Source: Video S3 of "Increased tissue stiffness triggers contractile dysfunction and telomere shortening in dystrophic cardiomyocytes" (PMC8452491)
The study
The authors make cardiomyocytes from human induced pluripotent stem cells (iPSCs) of DMD patients, who lack dystrophin, and of controls, including isogenic pairs. They examine calcium handling, contraction and telomeres, and use hydrogels mimicking healthy (10 kPa) or fibrotic (35 kPa) heart tissue.

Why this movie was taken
It belongs to the traction force microscopy set. A single control iPSC-derived cardiomyocyte sits on a micropattern with a 7:1 length:width ratio on a soft gel containing fluorescent beads. Bead displacements are tracked and converted to traction stress by Fourier transform traction cytometry. This is the computed heatmap, not a direct image of the cell; companion movies show brightfield and beads. Colour gives traction stress, presumably from dark blue (low) to red (high); no colour bar is shown. The green ellipse is not explained; it probably marks the cell or analysis region. The control line, gel stiffness, frame interval and scale are not stated for this file.

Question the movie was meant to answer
Where under the cell is traction stress exerted, how large is it, and does it change with time?

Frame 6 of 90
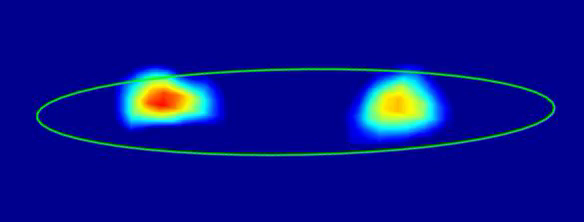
A single human heart muscle cell goes from rest to a strong pull on its soft gel. In cardiomyocytes generally, an action potential opens L-type calcium channels, the ryanodine receptors release more calcium from the sarcoplasmic reticulum, and calcium binding to troponin lets myosin pull on actin. Sarcomeres in series shorten, and integrin adhesions and the dystrophin complex pass the force to the matrix; SERCA and the sodium-calcium exchanger then clear calcium and the cell relaxes. This control cell should have dystrophin, so it gives the healthy baseline.

No stress shows through frame 5, and at frame 6 both halves of the map are heavily loaded, so this is an active twitch rising within one frame interval, not steady resting tension. Two patches with little between them fit a contractile dipole. The map gives magnitude only, but the companion bead movie, which follows the same beat sequence, shows the gel drawn inward at the two ends of the cell. The ellipse is therefore probably an analysis region about twice the cell's length, and the anchorages sit near the cell ends, as in other single iPSC-derived cardiomyocytes (PMC5884520). One patch peaks higher, but the other spreads wider and carries about 0.9 times as much summed signal, close to what balanced forces require.

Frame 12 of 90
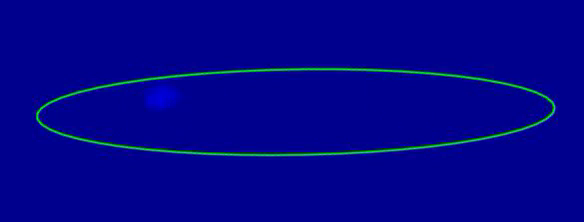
The cell finishes a twitch and relaxes. Stress peaks one frame later, at frame 7, then falls over about five frames, slowly at first, fastest mid-decline and with a faint tail, until only a trace remains at the stronger patch.

Both patches rise and fall together without migrating, as expected if one cell-wide calcium transient drives sarcomeres pulling on two stable anchorages. The adhesions probably hold while the load drops; detachment would not explain such a matched, graded decline. Underneath, SERCA and the sodium-calcium exchanger are probably clearing calcium, so thin filaments switch off, cross-bridges detach, and the stretched gel and titin help restore cell length. The stronger patch vanishing last may simply reflect its higher peak crossing the display floor later. Near-zero stress need not mean zero tension: if displacements are measured against the relaxed cell, constant resting pull is invisible.

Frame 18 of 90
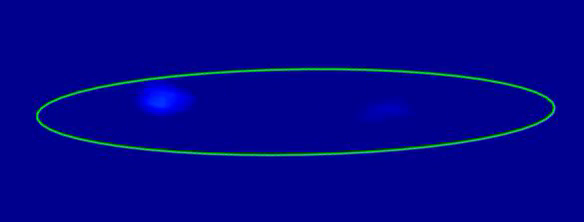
The cell reaches its resting baseline and then loads the gel again, so the force is cyclic. Stress disappears even at the stronger patch in frame 13 and stays absent through frame 17; at frame 18 it has returned at both anchorages, still modest and again higher at the same one. Because the map was empty one frame earlier and unloading takes about five frames, this is probably the early rise of a second beat and not a beat already fading.

Stress reappears in the same two regions, which strengthens the case that the adhesions held while the load fell: the myofibrils seem to pull on established anchorages instead of building new ones each beat. At the weaker site this first load lies toward the cell centre, inside the place where the first beat peaked. In the quiet phase, SERCA was probably refilling the sarcoplasmic reticulum while sodium and calcium channels recovered from inactivation. A new action potential would then release calcium and re-engage cross-bridges across the cell. Human iPSC-derived cardiomyocytes often beat spontaneously, but pacing is not stated, so the trigger remains unknown.

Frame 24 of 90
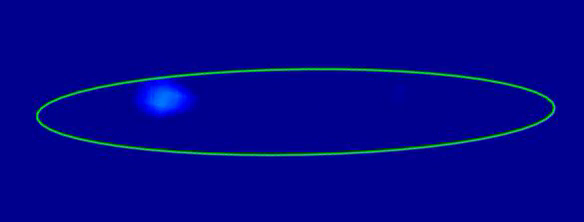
The cell completes a second twitch and is almost relaxed again. Traction climbs steeply in one frame, peaks at frame 20, then declines over at least four frames. Fast loading and slower unloading suit a healthy calcium cycle: L-type channels and ryanodine receptors release calcium in a burst, whereas relaxation waits for slower calcium removal and cross-bridge detachment. Frame spacing may hide the true rise time.

The peaks at frames 7 and 20 put the beats about 13 frames apart, although one interval cannot establish regularity. The same two sites again load together, but they do not unload equally: by frame 24 the weaker site has almost emptied while the stronger one still carries clear load, and the weaker one falls nearly one frame ahead. Balanced forces make a truly one-sided pull unlikely, so some of its load is probably spread below the display floor. That site peaks lower than in the first beat and has a larger shoulder toward the cell centre, which loads during the rise and fades before the core; smaller adhesions or less-loaded myofibrils may pull there. The stronger site reaches the darkest red, so its true peak may be clipped.

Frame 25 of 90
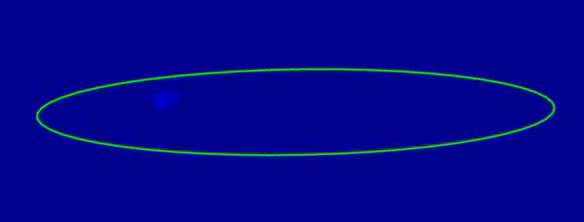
The cell has almost finished relaxing from its second twitch. Only a trace of stress remains at the stronger anchorage, and the weaker one has dropped out of view. The remnant sits where the peak load was instead of sliding toward the cell centre, which again favours adhesions that stay put while the myofibrils let go.

The useful point is timing: at the stronger anchorage this trace comes five frames after the peak, just as it did in the first beat, so relaxation there matches at this frame spacing. The match does not extend to the weaker anchorage, which emptied about a frame sooner this time. There is no sign so far of slowed or incomplete relaxation. In dystrophin-deficient cardiomyocytes, other work often reports disturbed calcium handling, so a repeatable return toward baseline is a useful control feature. Calcium is not measured here, however, and two beats are few. The last cross-bridges are probably detaching as troponin loses calcium, while the gel recoils elastically.

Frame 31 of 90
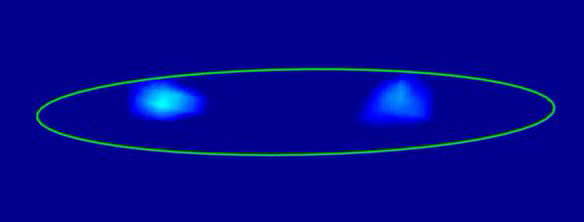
The cell finishes relaxing, rests, then loads the gel again, the start of a third beat. Stress is gone from both anchorages by frame 26, six frames after the peak, matching the first beat's return to baseline, and stays absent through frame 30. At frame 31 both sites carry moderate stress, so the load is rising. It is 13 frames after the modest loading at frame 18 but about five times larger in summed signal, so this rise has been caught later in its course, as if the beat came slightly early. A peak is expected near frame 33. The weaker site's centre-facing shoulder is present, as it was during the previous rise.

Underneath, a fresh calcium release is probably recruiting cross-bridges throughout the cell, since two well-separated sites are loaded together. The unloaded phase between beats suggests relaxation had time to finish before reactivation.

Both anchorages lie toward the same long side of the ellipse. That need not mean the myofibrils run off the midline: in the companion brightfield and bead movies the gel is drawn inward at the cell's own ends, so the ellipse is probably a loosely placed analysis region.

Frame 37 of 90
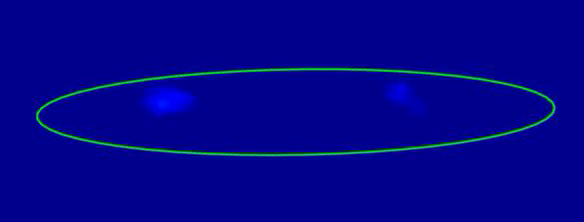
The cell completes a third twitch and is nearly relaxed. Loading jumps from modest to near-maximal in one frame, peaks at frame 33, and fades over the next four to traces at both anchorages. Peaks at frames 7, 20 and 33 give two equal 13-frame intervals, so the rhythm is regular so far, whether from spontaneous firing or pacing.

The weaker anchorage also loads and unloads differently. Its centre-facing shoulder is present at frame 31 but gone by frame 35, although the core carries more stress then, which weakens my earlier suggestion that the display floor alone hides it. At frame 36, with core stress similar to frame 31, the remaining load instead extends toward the nearer cell end. Probably the myofibrils pulling on the inner adhesions release earlier, through local differences in calcium removal or cross-bridge detachment. Viscous lag in the cell or gel, or noise in the computed map, could also contribute.

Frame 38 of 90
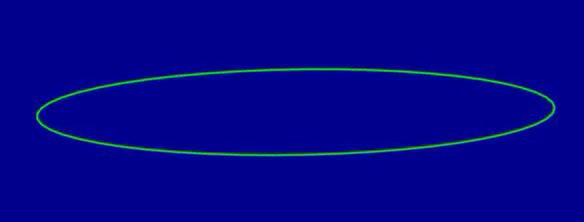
The cell has fully relaxed from its third twitch: the traces left at both anchorages in frame 37 are gone one frame later, with no visible stress anywhere under the cell. The myofibrils have probably released their last active cross-bridges as calcium left troponin, letting the gel return to its reference position. The even baseline shows no build-up of residual stress across three beats, though constant resting pull would still be hidden.

Baseline arrives five frames after the peak, where the first two beats still showed a trace at that point. Faster calcium removal is possible, but a beat falling slightly earlier between frames, or a faint remnant below the display floor, explains it as easily. The earlier 13-frame rhythm and matched relaxations therefore hold only to about one frame. Both anchorages also clear within the same interval this time, so the stronger site vanishing last is not resolved in this beat.

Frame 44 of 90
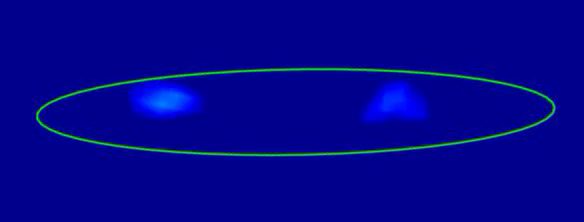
The cell has left its relaxed state and is loading the gel again, the start of a fourth beat. Through frame 43 there is no stress, so the modest load now at both anchorages, higher at the usual one, is rising. It comes 13 frames after the loading at frame 31 but is only about half as large, so this rise has been caught slightly earlier in its course. The early clearing of the third beat therefore disturbed the rhythm by no more than a fraction of a frame, and a peak is expected near frame 46.

A new action potential has probably released calcium from a refilled sarcoplasmic reticulum, engaging cross-bridges along the myofibrils that pull on both anchorages. The weaker site spreads toward both the cell centre and the nearer end. Its inner shoulder again accompanies loading, as expected if the adhesions there are pulled early. The outward extension is present too, so it is not unique to late relaxation; my suggestion of local release timing now rests mainly on the inner shoulder's early loss.

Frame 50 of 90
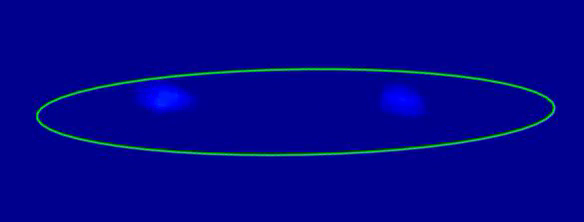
The cell completes a fourth twitch and is nearly relaxed, with the peak at frame 46 as expected. Peaks at frames 7, 20, 33 and 46 now give three equal 13-frame intervals, so activation is steady, whether spontaneous or paced. Most loading again arrives in one frame, whereas unloading takes at least four and leaves traces at both anchorages, as in the third beat at this stage. A burst of calcium release followed by slower removal and cross-bridge detachment probably underlies this asymmetry.

The weaker anchorage repeats its different loading and unloading paths. Its centre-facing shoulder accompanies the rise and peak, shrinks by frame 47, and is absent at frame 49 although the core carries at least as much stress as at frame 44. This repetition makes random noise less likely. The stronger anchorage shows no clear counterpart, which argues against uniform gel lag and favours a local cause, perhaps earlier release of myofibrils pulling on inner adhesions. Local viscosity remains possible.

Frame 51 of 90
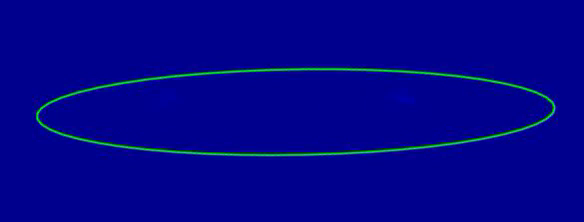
The cell has all but finished relaxing from its fourth twitch: the modest load both anchorages carried at frame 50 falls in a single frame to a barely detectable remnant at each. The remnants stay on the loaded sites, so adhesions again seem to hold as the myofibrils let go. Probably few force-bearing cross-bridges remain, and the gel is recoiling to its reference position. This last drop is only the small tail of the decline; most of the load was shed in the first two frames after the peak. Its abruptness may owe something to stress falling below the display floor, so it says little about how fast the last cross-bridges detach.

Five frames after the peak, the first two beats left a trace at the stronger anchorage, the third left none, and this one leaves almost nothing at both. That favours small timing or detection differences over truly faster calcium removal in the third beat. Neither site clearly outlasts the other here, so the stronger anchorage vanishing last is not a consistent feature.

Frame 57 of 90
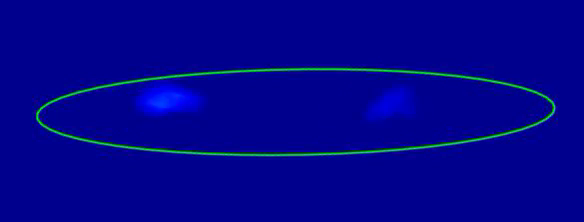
The cell completes its fourth relaxation, rests, and then loads the gel again, the start of a fifth beat. Stress is gone from both anchorages by frame 52, six frames after the peak, and stays absent through frame 56, so the baseline still resets with no visible residual stress and the modest load at frame 57 is rising. It comes 13 frames after the loading at frame 44 and is about half as large, so the rise has been caught a little earlier again. The rhythm is steady to within a fraction of a frame, with a peak expected near frame 59. A fresh calcium release is probably engaging cross-bridges along the myofibrils between the two anchorages.

At the weaker anchorage, the new load reaches toward the cell centre, whereas the last trace at frame 51 lay on its outer side. This again suggests that inner adhesions are pulled early and released early. The stronger anchorage now also extends toward the centre, so calling it free of a counterpart may have been too firm; whether that extension disappears early during unloading will test whether the difference is truly local.

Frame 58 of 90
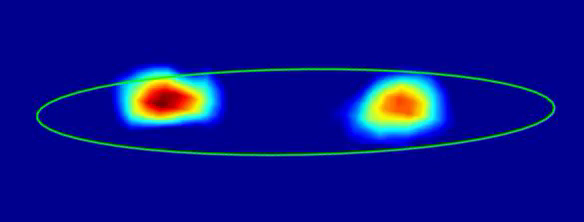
The cell makes the steep part of its fifth contraction. In one frame both anchorages go from faint to high stress, the stronger one already near the top of the scale. The peak expected near frame 59 is not yet established.

This jump probably reflects ryanodine receptors releasing calcium almost together, amplified by cooperative thin-filament activation: in cardiac muscle, bound cross-bridges help expose further myosin sites on actin. Both distant anchorages load within the same interval, as cell-wide activation predicts, though a fast calcium wave could be hidden between frames.

At the weaker site, the centre-facing shoulder remains while the load spreads somewhat more toward the nearer cell end, consistent with inner adhesions being pulled first. Stress at the stronger site spills past the ellipse, but the companion brightfield and bead movies suggest that the ellipse is not the cell edge. Each patch looks broad for the cell end beneath it, probably because the reconstruction blurs the stress, so patch width need not equal adhesion area.

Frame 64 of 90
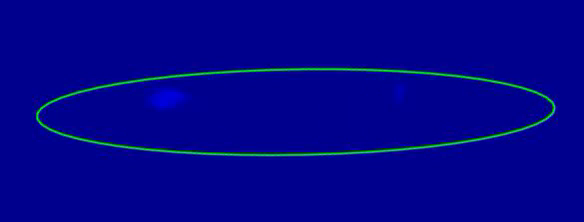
The cell completes a fifth twitch and is almost relaxed, with traction peaking at frame 59 as predicted: four equal 13-frame intervals now support steady activation. Stress one frame before and after the peak is nearly equal, but two frames after, it is far above the modest load two frames before. The slow part of relaxation is therefore the lower tail, where continuing calcium removal and cross-bridge detachment probably set the pace.

At matched core stress, the weaker anchorage's centre-facing shoulder is smaller at frame 60 than at frame 58, and it has gone by frame 61. The stronger anchorage keeps its extension toward the centre through frame 63. That answers the test set earlier: early inner release looks local to the weaker site, favouring differences in myofibrils, adhesions or local viscosity over uniform gel lag. A faint signal outside the ellipse near peak suggests reconstruction noise, so the shoulder's dimmest edge and the last trace at the weaker site deserve caution.

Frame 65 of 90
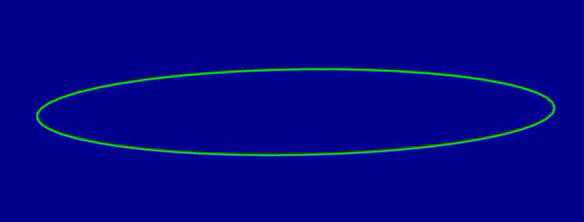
The cell has finished relaxing from its fifth twitch: the small loads left at both anchorages in frame 64 are gone one frame later, leaving no visible stress under the cell. Its last force-bearing cross-bridges have probably detached as troponin lost calcium. Five beats have now returned to the same baseline, so contraction leaves no visible residual stress, although a constant resting pull would remain hidden.

The weaker site's last trace disappears together with the stronger one, so it was probably tied to the beat and not a fixed background artefact, though reconstruction error can also scale with load.

Baseline is reached six frames after the peak, whereas the third beat needed only five. The remnant at five frames shrank in the third and fourth beats and returned in the fifth, so it shows no progressive slowing or speeding of relaxation. Small variations in beat timing or calcium removal could explain this. If the rhythm holds, loading should reappear near frame 70.

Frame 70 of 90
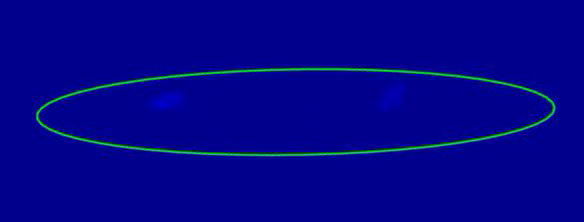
The cell leaves its fifth resting phase and begins to load the gel again, at the foot of a sixth beat. Faint stress has returned at both anchorages when predicted, 13 frames after the early loading at frame 57, so a peak is expected near frame 72. The sites have not visibly moved, which fits adhesions that persist between beats. Calcium has probably just begun rising, with few cross-bridges yet carrying force.

Sampling every 13 frames also suggests slight beat-timing variation. Loading was absent at frame 5, modest at 18 and moderate at 31, then smaller at 44 and 57, and is faint now. The rise was first caught progressively later, then progressively earlier, so the first two intervals were just under 13 frames and the following ones just over. A fixed period out of step with the frame rate would slip in one direction only, so this reversal favours small variation in firing, or uneven frame spacing, over perfectly regular activation. It gives no reason to suspect altered calcium removal.

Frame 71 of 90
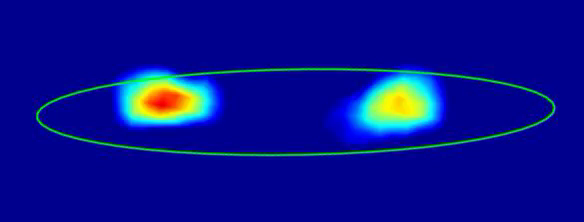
The cell makes the steep part of its sixth contraction, confirming that the faint load at frame 70 was the foot of a rise. Both anchorages go from barely loaded to high stress in one frame, the stronger one near the top of the scale. Because this rise was caught lower than the fifth, it tightens the timing: most of the force develops within a single frame interval. Ryanodine receptors have probably released calcium across the cell, and cross-bridges are recruited cooperatively while calcium removal is still being outpaced. The peak expected near frame 72 remains to be seen.

At the weaker site, the faint stress one frame earlier already leaned from the core toward the cell centre, as the early loads at frames 18 and 57 did, but the distinct centre-facing shoulder appears only now, with the bulk of the load. That gives modest support for inner adhesions being pulled first; a weak shoulder could have been below the display floor. Their early release during relaxation is a separate and firmer observation.

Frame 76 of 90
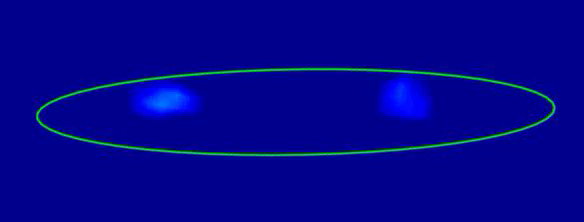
The cell reaches its sixth peak at frame 72, as predicted, and is now well into relaxation, with modest load left at both anchorages. Six peaks give five intervals of 13 frames at this frame spacing. Both sites carry slightly more stress one frame after the peak than one frame before it, whereas the fifth beat was nearly symmetrical. Together with the fainter start at frame 70, this suggests that the beat fell slightly late between frames, not that calcium removal slowed. Since the first beats came slightly early, this is better read as small beat-to-beat variation than as a fixed longer period. Calcium is probably falling now, with cross-bridges detaching faster than they re-form.

The weaker anchorage again lets go of its centre-facing shoulder early: the shoulder is smaller at frame 73 than at frame 71 although the core bears more stress, and it is gone by frame 75. Repeated release under higher core load makes a display-floor explanation unlikely; local differences in myofibrils, adhesions or viscosity remain possible. The stronger site's broad saturated core means that beat-to-beat force there cannot be compared.

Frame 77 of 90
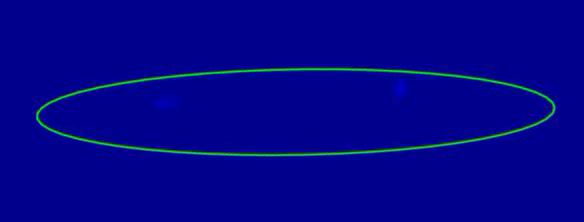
The cell has nearly finished relaxing from its sixth twitch: the modest load at both anchorages in frame 76 falls within one frame to a barely visible remnant at each. Few force-bearing cross-bridges probably remain as troponin loses the last of its calcium and the gel recoils. The stronger site was clearly more loaded one frame earlier, yet its remnant is no brighter than the other. It has therefore shed more stress in this interval and again does not outlast its partner.

At the weaker anchorage, the trace sits on the core and the extension toward the nearer cell end has faded too. That limits the local pattern to early loss of the inner shoulder; outer adhesions are not shown to hold longest.

A remnant five frames after the peak is within the range of earlier beats, so relaxation shows no progressive slowing. If the beats are slipping later, frame 83 should be as faint as frame 70, or fainter.

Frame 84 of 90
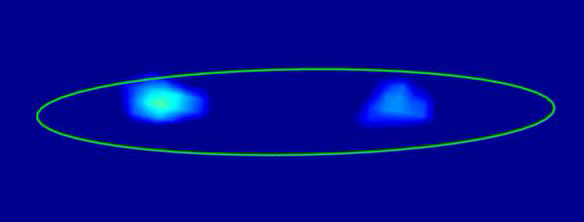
The cell finishes its sixth relaxation, rests, and then loads the gel again, partway up a seventh contraction. Stress is gone from both anchorages by frame 78, six frames after the peak, and stays absent through frame 83, so the moderate load at both usual sites in frame 84 is rising. The weaker site's centre-facing shoulder is present, as in earlier rises. Calcium is probably still recruiting cross-bridges along the myofibrils.

Thirteen frames earlier, at frame 71, the stronger anchorage was already near the top of the scale; now it is only mid-scale, and frame 83 is empty where frame 70 held a faint load. This beat has probably come later than the previous ones, about half a frame more than 13 frames after the sixth, the longest interval so far. A slower or weaker contraction could also leave frame 84 only moderately loaded, so the coming peak, expected near frame 85 or 86, is the test: full height would favour timing, whereas a low peak would suggest less calcium release or weaker cross-bridge recruitment.

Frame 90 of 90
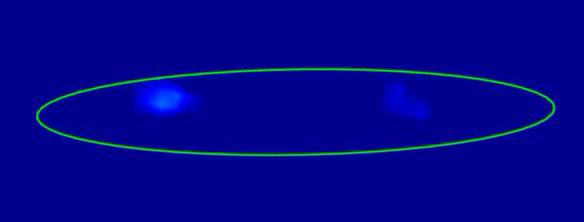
The cell completes a seventh contraction and is nearly relaxed when the movie ends, so its final return to baseline is not seen. Load jumps to near-maximal in one frame and holds through frames 85 and 86, so the true peak probably falls between them. This near-full peak favours the timing explanation for the modest load at frame 84: the beat came about half a frame late, with no sign of reduced calcium release or cross-bridge recruitment. Across the seven beats the interval varies by roughly a frame around 13. Clipping still hides the stronger site's true maximum.

The weaker site's centre-facing shoulder again shrinks while its core load rises slightly from frame 85 to 86. It is absent at frame 89, although core stress then is close to that at frame 84, so the early inner release recurs, cause unresolved. Overall, this control cell repeatedly pulls on two stable anchorages, probably at its two ends, loading fast and unloading more slowly as calcium is probably cleared. Without a colour bar, absolute stress remains unknown.

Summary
This single control heart muscle cell starts at rest (frames 1–5), then beats seven times, pulling on the gel at two anchorages, one in each half, with no visible stress left between beats. Traction peaks at about frames 7, 20, 33, 46, 59, 72 and 85–86. The mean interval is about 13 frames, slightly shorter early (about 12.7–13) and longer late (up to about 13.6); whether the rhythm is spontaneous or paced is not stated. Most force arrives within one frame interval, whereas unloading takes about five or six, and visible stress is gone by frames 13, 26, 38, 52, 65 and 78. The movie ends during the seventh relaxation.

Probably each action potential triggers calcium release across the cell, cross-bridges shorten the sarcomeres, and adhesions pass the force to the gel. SERCA and the sodium-calcium exchanger then clear calcium, and the cell relaxes. The anchorages stay in place, so adhesions probably persist between beats. Calcium, sarcomeres and adhesions were not imaged, so this mechanism rests on other work.

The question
The movie answers this partly. Where is clear on the map: stress concentrates at two stable sites with little between them (frame 6). They lie well inside the ellipse, but the ellipse is probably not the cell edge. The companion bead movie follows the same beat sequence and shows the gel drawn inward at the two ends of the cell seen in brightfield, so the anchorages are probably near the cell ends, as in other single iPSC-derived cardiomyocytes (PMC5884520). Change with time is also clear: both sites load and unload nearly together over seven beats, as shown by the early rise at frame 70, the high load one frame after rest at frame 6 and the almost empty map at frame 51. How large is answered only relatively. One site usually peaks higher, though near the peaks the other carries about 0.7 to 0.9 of its summed signal. Without a colour bar there are no absolute values, and clipping may hide the stronger peak. Constant resting tension would be invisible if the relaxed cell is the reference.

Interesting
First, the weaker anchorage loses its centre-facing shoulder early during unloading. It is present at frame 31 but absent at frame 35, when core stress is higher; the other beats repeat this, and the stronger anchorage shows no consistent counterpart. Inner myofibrils may release first, or local viscosity may differ. I am fairly confident of the pattern, not the cause. Imaging sarcomeres, calcium and beads together, with reconstruction controls, would test it.

Second, in the second beat the weaker anchorage peaks lower, spreads further toward the cell centre and empties nearly one frame before the stronger one (frame 24). Balanced forces make a one-sided pull unlikely, so its load may have spread below the display floor. Confidence is moderate. Vector traction maps without a floor would test this.

Third, sampling every 13 frames catches the rise at different levels: none at frame 5, modest at 18, moderate at 31, smaller at 44 and 57, faint at 70 and none at 83. The slip changes direction, so one fixed period mismatched to the frame rate cannot explain it. Firing probably varies by a fraction of a frame per beat, or the frames are unevenly spaced. Confidence is moderate. Faster imaging with voltage recording and controlled pacing would separate these.

